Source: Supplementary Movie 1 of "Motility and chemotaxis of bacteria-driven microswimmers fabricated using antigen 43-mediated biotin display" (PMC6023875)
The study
The authors engineer Escherichia coli to display biotin on its surface through a modified autotransporter, antigen 43, so that the cells bind streptavidin-coated plastic (PMMA) microparticles. They study the motility and chemotaxis of the resulting "bacteriabots".

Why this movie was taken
It is one of a set comparing bacteriabots with different numbers and arrangements of attached bacteria. This one is the case of one bacterium on one particle. Cells are wild-type (MG1655) E. coli carrying the biotin-display construct and inducible GFP (green); the particles are red fluorescent, 2.2 µm in the corresponding figure. Single panel, two-colour widefield fluorescence time-lapse with a 40x objective. The printed clock runs from 0.0 to 6.5 s over 52 frames, about 0.13 s apart (the methods state 10 frames per second). Scale bar 8 µm. Green objects without red are cells with no visible particle.

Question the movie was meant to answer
How does a particle with a single attached bacterium move, and how are cell and particle oriented relative to the direction of travel?

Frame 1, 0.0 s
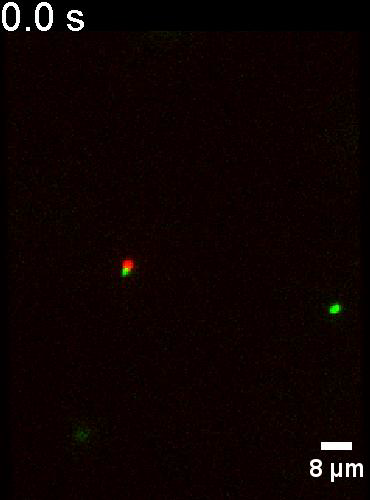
A single E. coli cell is coupled to a plastic bead as a two-part swimmer, with the cell as motor and the particle as cargo. The modified antigen 43 displays biotin on the outer membrane, where it binds the particle's streptavidin tightly enough that the link should hold under swimming forces. GFP fills the cell body; the flagella are unlabelled, so their action has to be inferred from motion. In free E. coli, counterclockwise motor rotation gathers the flagella into a bundle that pushes the cell forward, and clockwise switching loosens it and causes a tumble. At this scale viscosity dominates, so the body stops almost as soon as thrust does. A 2.2 µm particle adds drag and, if thrust is off-centre, torque that could curve the path. The movie tests how this pair travels and whether the cell pushes from behind.

At 0.0 s the pair is assembled: the GFP-filled cell meets the particle on one side and projects outward from it, with signals overlapping at the junction. This suggests attachment near a pole, although tilt and blur leave that uncertain. One cell without a visible particle is in focus nearby, and a fainter one probably lies at another depth. A single frame cannot yet show whether any of them is swimming.

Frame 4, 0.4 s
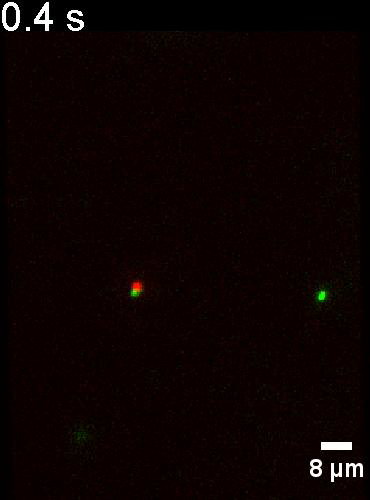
The bacterium is powering the pair, which covers about 6 µm in 0.4 s (roughly 15 µm/s in the image plane) with fairly even steps. That is far more than diffusion would move a 2.2 µm particle in this time. Flow is unlikely, because the nearby cell without a visible particle swims a different way and the faint cell barely moves. Smooth progress suggests a run, with a flagellar bundle at work and no obvious tumble.

The cell leads and the particle trails, against the simple picture of the cell pushing from behind. In peritrichous E. coli the bundle can form at either pole, so here it probably extends backward past the particle, still pushing its own cell body while the adhesive link tows the cargo.

The cell stays at the front but switches from one side of the travel axis to the other and back. This wobble probably reflects the body counter-rotating against its bundle, with the off-axis load exaggerating the swing; 0.13 s sampling cannot give the true rotation rate.

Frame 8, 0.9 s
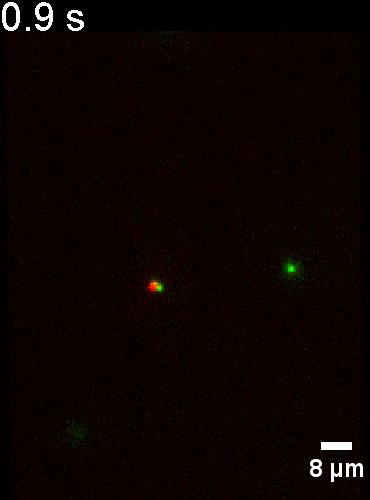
The bacterium takes the pair onto a new heading while cell and bead turn over together. Right after 0.4 s the travel direction swings by about 70°, and progress drops from roughly 15 to 10 µm/s in the plane; the pair then advances fairly evenly and nearly straight, about 5.5 µm by 0.9 s. The turn carries the cell to the rear of the bead. It then appears to swing around in one sense, past the side and to the front, about 0.7 of a turn in 0.5 s. The cell-leading order noted earlier was therefore not a fixed orientation.

Abrupt turn, slower progress and loss of the cell-first order together fit a tumble, with some flagella leaving the bundle and re-forming it. In free E. coli a tumble lasts about 0.1 s and turns the cell by 62–68° on average (PMC8291660). Thrust missing the pair's centre of drag could also turn it, and 0.13 s sampling cannot prove the sense of rotation. Contact held throughout, as expected of a firm biotin–streptavidin link.

The unloaded cell covers about 10.5 µm, roughly twice as far, consistent with cargo drag, though individual cells vary. Its body wobbles too, then blurs, probably leaving focus.

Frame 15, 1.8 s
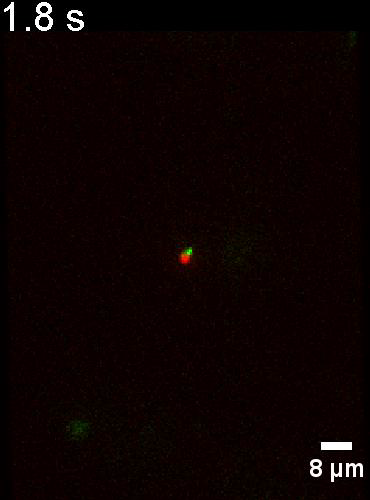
The bacterium keeps pulling its cargo along but changes heading. The pair advances about 11 µm in 0.9 s, slowly at first (about 1 µm per 0.13 s) and then roughly 2 µm per step, while its path bends by some 60°. The slow start could mean motion partly out of plane, or a brief weakening of the bundle. Since the flagella are unseen, a mild tumble followed by a new run cannot be separated from smooth steering by off-centre thrust.

The cell stays broadly on the leading side, swinging to either flank of the curving path. It extends clear of the particle, then overlaps it almost fully at 1.5 s, then extends again, so the joined pair probably tips through the focal plane, supporting a three-dimensional wobble. No full turnover recurs, so the earlier one looks more like a transient reorientation than steady rolling.

The unloaded cell covers at least 12 µm in the plane while defocusing. That narrows the earlier twofold gap, making it weak evidence for the cargo's drag.

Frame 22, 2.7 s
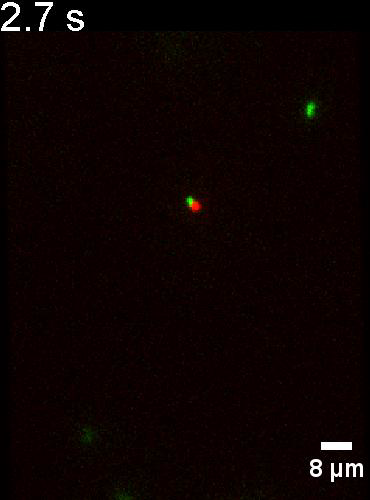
The bacterium keeps the pair moving at close to its opening speed, about 13 µm net in 0.9 s (15 µm/s), but its path goes on curving. The heading turns by some 40°, in the same sense as the previous bend. Progress is uneven: steps of about 2–2.5 µm are interrupted by one of only about 1.2 µm near 2.3 s, when the cell swings some 70° across the travel axis. A slow, one-sided curve suggests steering by slightly off-centre thrust on a largely intact flagellar bundle; a mild tumble at 2.3 s is possible, but the curve spans more than that one step.

The cell stays ahead of the particle throughout, strengthening the idea that it tows its cargo, probably with the bundle reaching back past the bead. It tilts to one flank, crosses to the other by 2.3 s, comes nearly in line, then tilts again, while the particle swings opposite. The attachment looks polar or oblique, and holds.

A cell without a visible particle enters and swims into focus, covering about 15 µm in the plane from 2.0 to 2.7 s, roughly 1.5 times the pair's distance. This again fits cargo drag, though from another individual. Its nearly opposite heading argues against flow.

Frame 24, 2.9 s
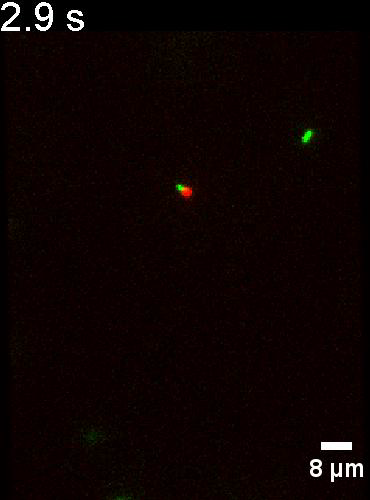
The bacterium continues the same run, probably with its flagellar bundle still intact: the pair advances another 4.5 µm or so in about 0.26 s (roughly 17 µm/s), its heading bending some 20° further in the same sense, with no stall or sharp turn that would suggest a tumble. The cell still leads and the particle trails.

The pair wobbles more sharply within the run. The cell crosses from one flank of the travel axis to the other and back in two successive frames, pivoting through roughly 50–60° each time while staying joined to the particle. This fits body counter-rotation sweeping the pair around a cone seen in projection. Since the swing reverses at every frame, it is probably undersampled.

The unloaded cell sharpens into focus and covers about 7 µm, again about 1.5 times the pair's distance. Its long axis also tilts relative to its path, so some wobble probably comes from the swimming cell itself, with the load perhaps enlarging it.

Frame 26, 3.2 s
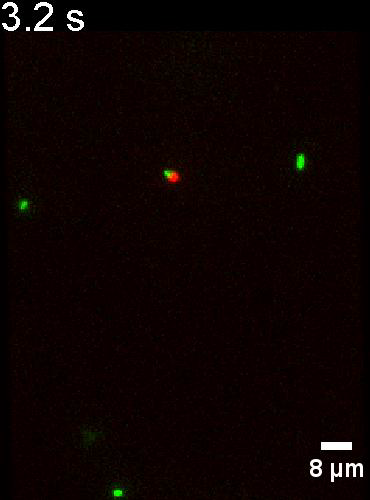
The bacterium is still in the same run, towing the particle about 5 µm in 0.26 s (near 18 µm/s in the plane), with no stall or sharp turn to suggest a tumble. The cell stays in front of the particle, so the towing arrangement holds.

The pair repeats its swing: the cell crosses the travel axis and returns, pivoting some 40–45° each way and ending almost as it stood at 2.9 s. Both signals swing together without separating, as expected if adhesion makes the pair nearly rigid and it rotates about its line of travel. Its return after two frames could be a true cycle of roughly 4 Hz, or faster body rotation aliased by the sampling; bodies of free E. coli typically counter-rotate at tens of hertz.

The unloaded cell covers nearly 7 µm, still about 1.4 times the pair's distance, while its axis comes into line with its path. A newly entered cell swims about 3.5 µm in one step on another heading, further evidence against flow.

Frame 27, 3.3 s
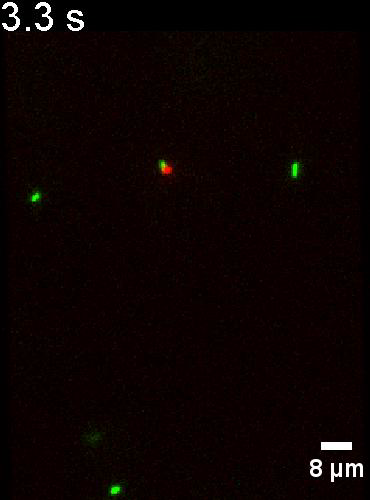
The bacterium keeps towing its particle in the same run: the pair advances about 2.7 µm in one 0.13 s step (roughly 20 µm/s in the plane), slightly faster than before though within measurement error, so the flagellar bundle is probably still intact. The cell remains ahead. It pivots some 20–30° around the particle, from a flank to nearly in line with the travel direction, while its own long axis still slants across the path. This fits the rotating, obliquely joined pair seen at another phase. Because this swing is smaller than the last ones, the apparent 4 Hz repeat looks less like a true cycle and more like undersampled rotation.

Unloaded cells now differ widely. The cell level with the pair covers only about 2.5 µm, its axis again tilted to its path, whereas the recently entered one covers about 3.7 µm. Individual speed or out-of-plane motion thus rivals cargo drag, making the earlier 1.4–1.5-fold ratios tentative.

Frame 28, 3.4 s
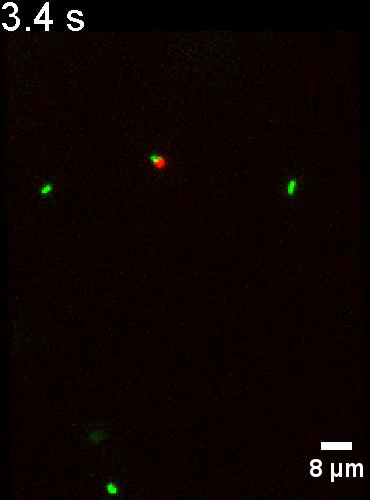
The bacterium is still running with its cargo in tow: the pair advances about 2.6 µm in this 0.13 s step (near 20 µm/s in the plane) on almost the same heading, so the flagellar bundle is probably still intact. The cell stays ahead and the cell-to-particle line keeps close to the direction of travel, shifting only slightly. The cell's own long axis, however, swings some 30° or more and now overlaps a different part of the particle. This fits an obliquely attached cell seen at another phase of body rotation; slippage at the joint is not needed to explain it.

The unloaded cell level with the pair covers about 4.5 µm, its axis nearly along its path, and the other fast swimmer about 3.4 µm. Over the last two steps each totals about 7 µm, against 5.3 µm for the pair. The wide difference noted at 3.3 s was therefore mostly step-to-step variation, and a ratio near 1.3 again fits modest cargo drag.

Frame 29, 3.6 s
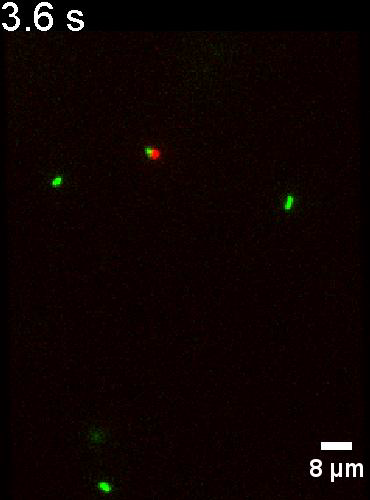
The bacterium continues its run with the particle in tow: the pair advances about 2.6 µm in this 0.13 s step (again near 20 µm/s in the plane) on a similar heading, so the flagellar bundle is probably still intact. The cell remains ahead but has moved off to one flank: the cell-to-particle line, close to the direction of travel in the last frame, now lies some 25° from it.

The cell's GFP now overlaps the particle mainly at the junction, where at 3.4 s it also reached across one side of the bead. The whole pair has probably rolled to another phase of its rotation, turning the obliquely attached cell with it. They stay in contact, so the adhesive link holds.

The two fast unloaded cells cover about 3.4 and 3.9 µm, again 1.3–1.5 times the pair. However, a third in-focus unloaded cell, beside the nearly stationary faint one, covers only about 2 µm, less than the loaded pair. Individual speed or out-of-plane swimming can therefore outweigh cargo drag.

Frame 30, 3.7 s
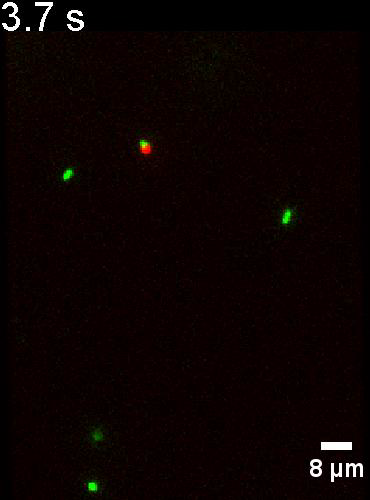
The bacterium keeps its run going, probably with the flagellar bundle still intact. The pair advances about 2.4 µm in this 0.13 s step (roughly 18 µm/s in the plane), within measurement error of the preceding steps, and shows no stall or sharp turn.

The cell remains ahead but pivots about 40° around the particle and crosses from one flank of the travel axis to the other. The bead swings the opposite way, so the cell and bead probably rotate as one obliquely joined body. Progress barely changes despite this swing, which fits body counter-rotation during steady thrust better than a tumble. The rotation rate remains unresolved.

The three in-focus unloaded cells cover about 3.0–3.6 µm. The one that lagged behind the pair in the last step now moves faster and looks more compact, as if tilted out of the plane. Its earlier slowness was therefore weak evidence that individual differences outweigh cargo drag. A modest drag cost remains plausible.

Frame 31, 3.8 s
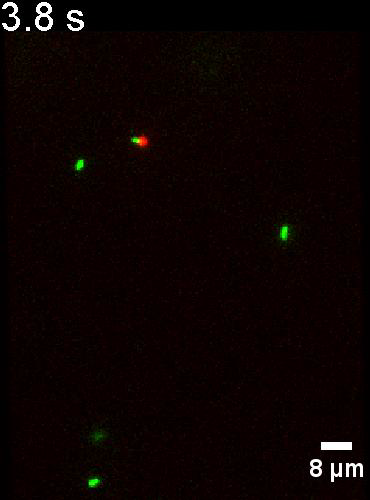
The bacterium is still towing its particle, probably on an intact flagellar bundle: the pair's midpoint advances about 2.2 µm in this 0.13 s step (near 17 µm/s in the plane), close to recent steps and on a similar heading. The cell leads but swings back across the travel axis, pivoting some 60–70° to the opposite flank and extending further clear of the bead while staying joined to it. This reversal of the last swing is among the widest in the run, yet costs little progress, so it fits an oblique, rigid pair rotating under steady thrust better than a tumble.

Two unloaded cells cover about 4 µm each, nearly twice the pair's distance. The third advances only about 1 µm even though its body looks longer, hence probably flatter in the plane. Out-of-plane swimming explains that less easily; a brief tumble or pause is possible. Its uneven progress makes it a poor reference for cargo drag.

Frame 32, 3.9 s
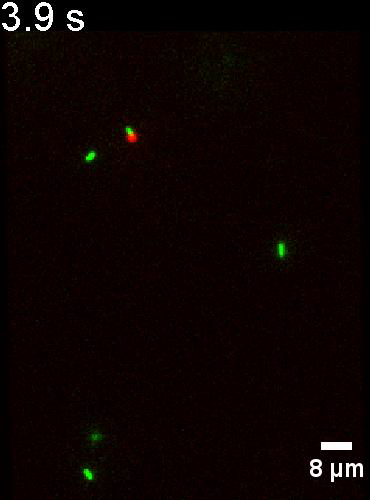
The bacterium is still running with its particle in tow, probably on an intact flagellar bundle: the pair's midpoint advances about 2.7 µm in this 0.13 s step (near 20 µm/s in the plane), at the fast end of its recent steps. The cell leads but again pivots 55-60° around the bead, crossing to the other flank of the travel axis while staying joined to it. This third wide flank-to-flank swing in a row costs no visible progress, which fits undersampled rotation of an oblique pair better than repeated tumbles.

The unloaded cell that had almost halted now advances about 2.6 µm, with its long axis turned by some 75° and lying roughly along its new path. Pause, reorientation and renewed progress strengthen the case for a brief tumble, although wobble could also contribute to the axis change. The other two cover about 3.6 and 4.5 µm, still faster than the pair, consistent with cargo drag.

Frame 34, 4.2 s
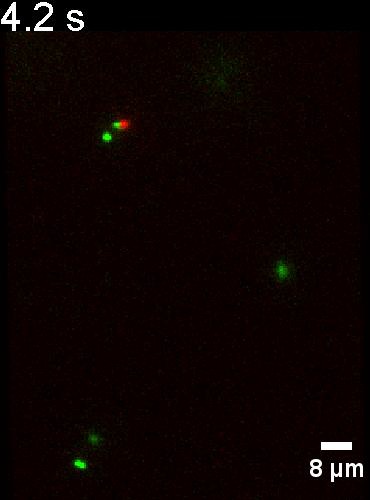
The bacterium still tows its particle, but a little less effectively: the pair's midpoint advances about 2.0 and then 1.7 µm in successive 0.13 s steps (16, then 13 µm/s in the plane), on much the same heading. With no sharp turn, this may be motion tilting out of plane or a slight loss of thrust rather than a full tumble.

The cell stays on the leading side. It pivots some 65° to the opposite flank, then stays there, about 45–55° off the travel axis, instead of swinging back. Breaking the frame-by-frame alternation again argues that it was a sampling effect, not a true beat.

An unloaded cell covers 6.6 µm on a converging path, ending about 4 µm from the towing cell in projection. Hydrodynamic coupling could contribute to the slowing if they share a depth, but that is speculation. The cell that recently reoriented stalls again (about 1 µm), then resumes (nearly 3 µm) with another axis change, so its stop-and-go swimming suggests repeated tumbling. The third defocuses, probably changing depth.

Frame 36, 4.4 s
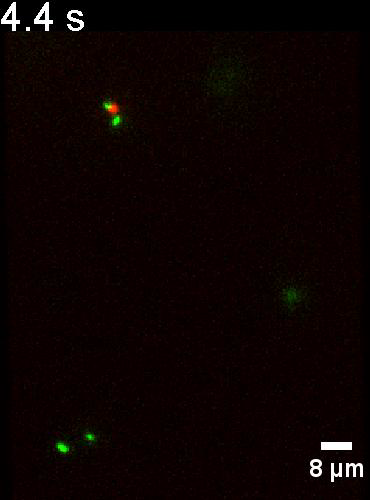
The bacterium recovers the speed that seemed to be slipping: the pair's midpoint advances about 2.4, then 2.9 µm in successive 0.13 s steps (roughly 19, then 22 µm/s in the plane). The earlier dip was therefore more likely out-of-plane motion or a brief fluctuation in thrust than the start of a tumble. The cell still leads, pivoting some 55° to lie nearly in line with travel. It then swings back about 25° as the path of the last step veers by a similar angle, leaving it on one flank.

The nearby unloaded cell crosses behind the pair, passing within about 3 µm of the bead, centre to centre. Because the pair speeds up during this approach, my suggestion of hydrodynamic slowing looks weaker. This cell could bind streptavidin on the bead too, but proximity in projection does not show contact.

The former stop-and-go cell now swims steadily, about 3 µm per step, while its axis swings widely and returns. Axis changes alone are thus poor evidence of tumbling.

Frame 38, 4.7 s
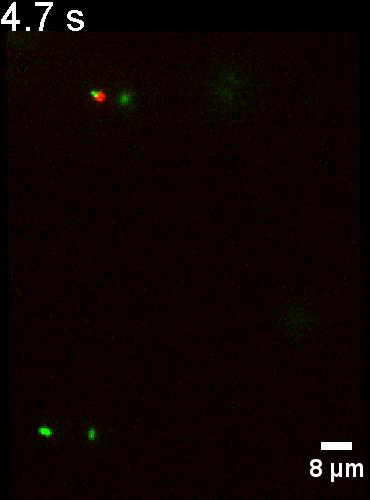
The bacterium keeps its run going with the particle in tow: the pair's midpoint advances about 2.6, then 2.0 µm in successive 0.13 s steps (roughly 20, then 16 µm/s in the plane). The path is back on the heading it held before 4.4 s, so the bend in that step was a brief sideways excursion, probably part of the wobble, and the run itself was not reoriented. The cell leads, pivoting 35–40° across the travel axis and back while the bead swings opposite. This again fits undersampled rotation of an oblique, nearly rigid pair.

The cell that passed behind now leaves, its distance from the bead widening from about 3 to 6.5 µm as it blurs, probably changing depth. It therefore made no lasting attachment, and the pair remains a one-cell swimmer.

That cell and two other unloaded swimmers each cover about 6 µm, some 1.3 times the pair's distance, consistent with modest cargo drag. The faint cell that has barely moved since the start has meanwhile come into focus. It shifts only about 1 µm while turning and has wandered no more than some 4–5 µm in 4.7 s, so it probably swims weakly or not at all and has drifted here through depth.

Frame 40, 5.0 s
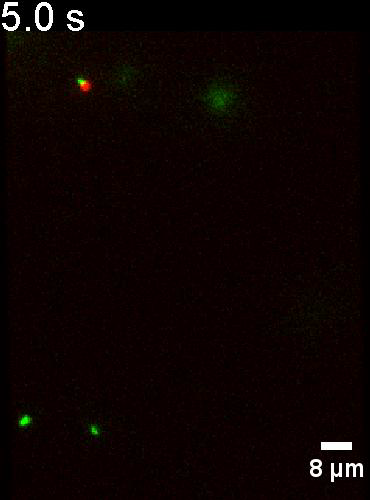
The bacterium holds its run and still tows the particle, probably on an intact flagellar bundle: the pair's midpoint advances about 2.5, then 2.3 µm in successive 0.13 s steps (roughly 19, then 18 µm/s in the plane), with only a slight bend in the path. The cell leads throughout. It pivots about 10° and then nearly 30° around the bead, crossing from one flank of the travel axis to just past the other. These smaller swings at unchanged speed again suggest that sampling catches a rotating oblique pair at arbitrary phases.

The cell that passed behind moves off to about 11 µm from the bead and blurs further, so hydrodynamic influence should be weakening.

The slow unloaded cell again shifts only about 1 µm while its axis keeps turning. Since it has moved this little all along, out of focus and now in it, a tumble or a swim along the line of sight is an unlikely reason. Free Brownian drift of a non-motile or weakly motile cell fits its small, irregular steps better.

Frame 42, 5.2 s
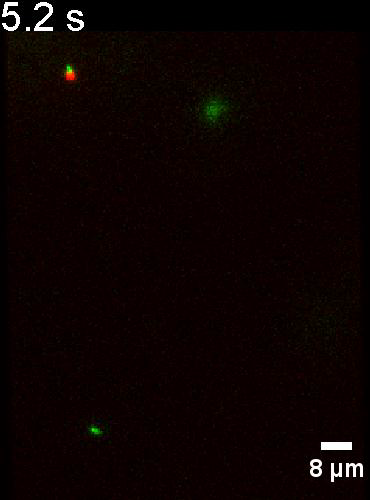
The bacterium is still running with its particle in tow, probably on an intact flagellar bundle: the pair's midpoint advances about 2.5, then 2.0 µm in successive 0.13 s steps (roughly 20, then 16 µm/s in the plane), with only a modest bend of some 20°. The cell leads, but first pivots about 40° to one flank, then swings back nearly 75° to the other. That second swing is among the widest between successive frames in this run, yet the pair still advances 2 µm and contact holds, again fitting undersampled rotation of an oblique, rigid pair rather than a tumble.

The slow unloaded cell scarcely advances (under 0.5 µm net) while its axis keeps turning. An ordinary tumble, about 0.1 s long in free E. coli (PMC8291660), cannot explain immobility that has lasted since the start. Firm tethering to a surface is also unlikely, because the same cell drifted several micrometres sideways and changed focus earlier. It is more probably a non-motile or weakly motile cell jostled by thermal motion. The cell that passed behind fades from focus.

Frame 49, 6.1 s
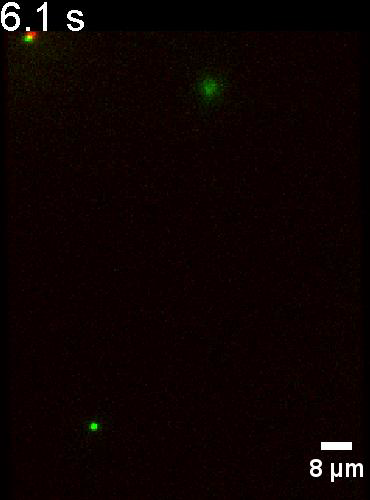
The bacterium tows its particle to the edge of the field, where their orientation finally departs from cell-first. Until 5.8 s the pair keeps running at an average near 18 µm/s in the plane, with uneven steps. The cell stays on the leading side despite a swing of about 70° and then one of about 55° back, again fitting undersampled rotation of an oblique pair.

From 5.8 s the cell turns in one sense, about 60° and then 30°, ending beside the particle, roughly across the travel axis, as visible progress falls to less than 2 µm per step. This could begin a turnover like that at 0.9 s, or a tumble, but the bead is cut off by the field edge, making the last speed and angle uncertain. Contact still holds.

The slow unloaded cell shifts only about 1 µm net in 0.9 s in small, irregular steps, while its body reorients and finally looks round, as if standing on end. Tipping end-on as well as turning in the plane fits a loose cell tumbled by Brownian rotation; weak motility could add to it.

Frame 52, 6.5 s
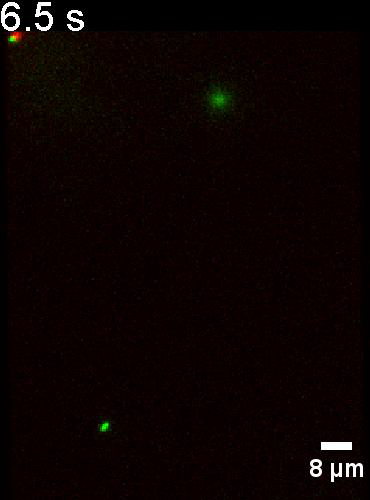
The bacterium keeps towing its particle but more slowly, on a new heading: the pair advances about 4 µm in 0.4 s (roughly 10 µm/s in the plane, about half its earlier pace), running along the field edge rather than out across it. The cell still swings from one flank of the new path to the other, yet lies on the leading side again. So the one-way turning I read at 6.1 s as a possible turnover looks more like reorientation. A brief tumble or partial loosening of the bundle would explain both bend and slowing, but out-of-plane motion could too, and edge cropping limits precision. Contact holds to the last frame.

The slow unloaded cell shifts nearly 3 µm, mostly in one last step of almost 2 µm, its largest in the movie, while its axis keeps turning. That exceeds its usual jostling and hints at some motility, but a single step cannot establish it.

Overall, this one-cell swimmer mostly travels cell-first, wobbling, with occasional reorientations.

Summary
A single biotin-displaying E. coli acts as motor for a streptavidin-coated bead. Flagella are unlabelled, so thrust from a rotating bundle is inferred from directed movement far beyond diffusion and from neighbours swimming in other directions, which argues against flow. The pair first moves cell-first at roughly 15 µm/s (0.0–0.4 s). It then turns by about 70° and slows to about 10 µm/s while cell and bead turn over through some 0.7 of a turn (0.4–0.9 s), which fits a tumble. From 0.9 to about 2.9 s it regains speed while its path curves steadily in one sense, by more than 100° in all. Next comes a nearly straight run (about 2.9–5.8 s), probably on an intact bundle, averaging about 18 µm/s in the plane, with a brief dip near 4.2 s. Throughout it the cell leads while swinging from flank to flank, as expected if an oblique, nearly rigid pair counter-rotates against its flagella. After 5.8 s the pair reorients and slows to about 10 µm/s along the field edge. Cell and bead never visibly separate.

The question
The movie answers this partly. This one-cell swimmer moves in sustained runs, first curved and then straight, with pronounced wobble and occasional reorientation. The cell mostly travels ahead of the bead, usually oblique to the path and crossing from side to side; 2.9, 3.7 and 4.4 s show this well, and 3.7–3.9 s shows the swings. The order is not absolute: the cell trails and passes the side during the turnover at 0.4–0.9 s, and lies across the path near 6.1 s. The set's movie of one elongated cell on one bead also shows the cell in front during its first seconds, but two pairs cannot establish a general rule. Unseen flagella, projection and 0.13 s sampling leave bundle position, three-dimensional path, attachment angle and rotation rate unresolved, and cropping weakens the last frames.

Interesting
First, the leading cell probably has its bundle extending back past the bead, which could shield or deflect the filaments. I am fairly sure of the cell-first order but unsure of the bundle's position. Dye-labelled flagella in many one-cell pairs would show it.

Second, the pair swings by up to about 70° between frames with little loss of progress, so off-axis torque may average out through body rotation, keeping the later path straight. Why the path curved before 2.9 s and not after is open. The swings are clear; their cause is moderately likely. Imaging at several hundred frames per second, ideally in three dimensions, while varying bead size or attachment angle, would test it.

Third, one unloaded cell hardly travels in the whole movie. Faint at first, it wanders a few micrometres, comes into focus by about 4.4 s, and keeps turning with small irregular steps until a larger step at the end. Drift through depth argues against firm surface tethering; a non-motile or weakly motile cell moved by Brownian motion is more likely, with moderate confidence. Comparing its displacements with those of non-flagellated mutants, at known heights above the glass, would test this.

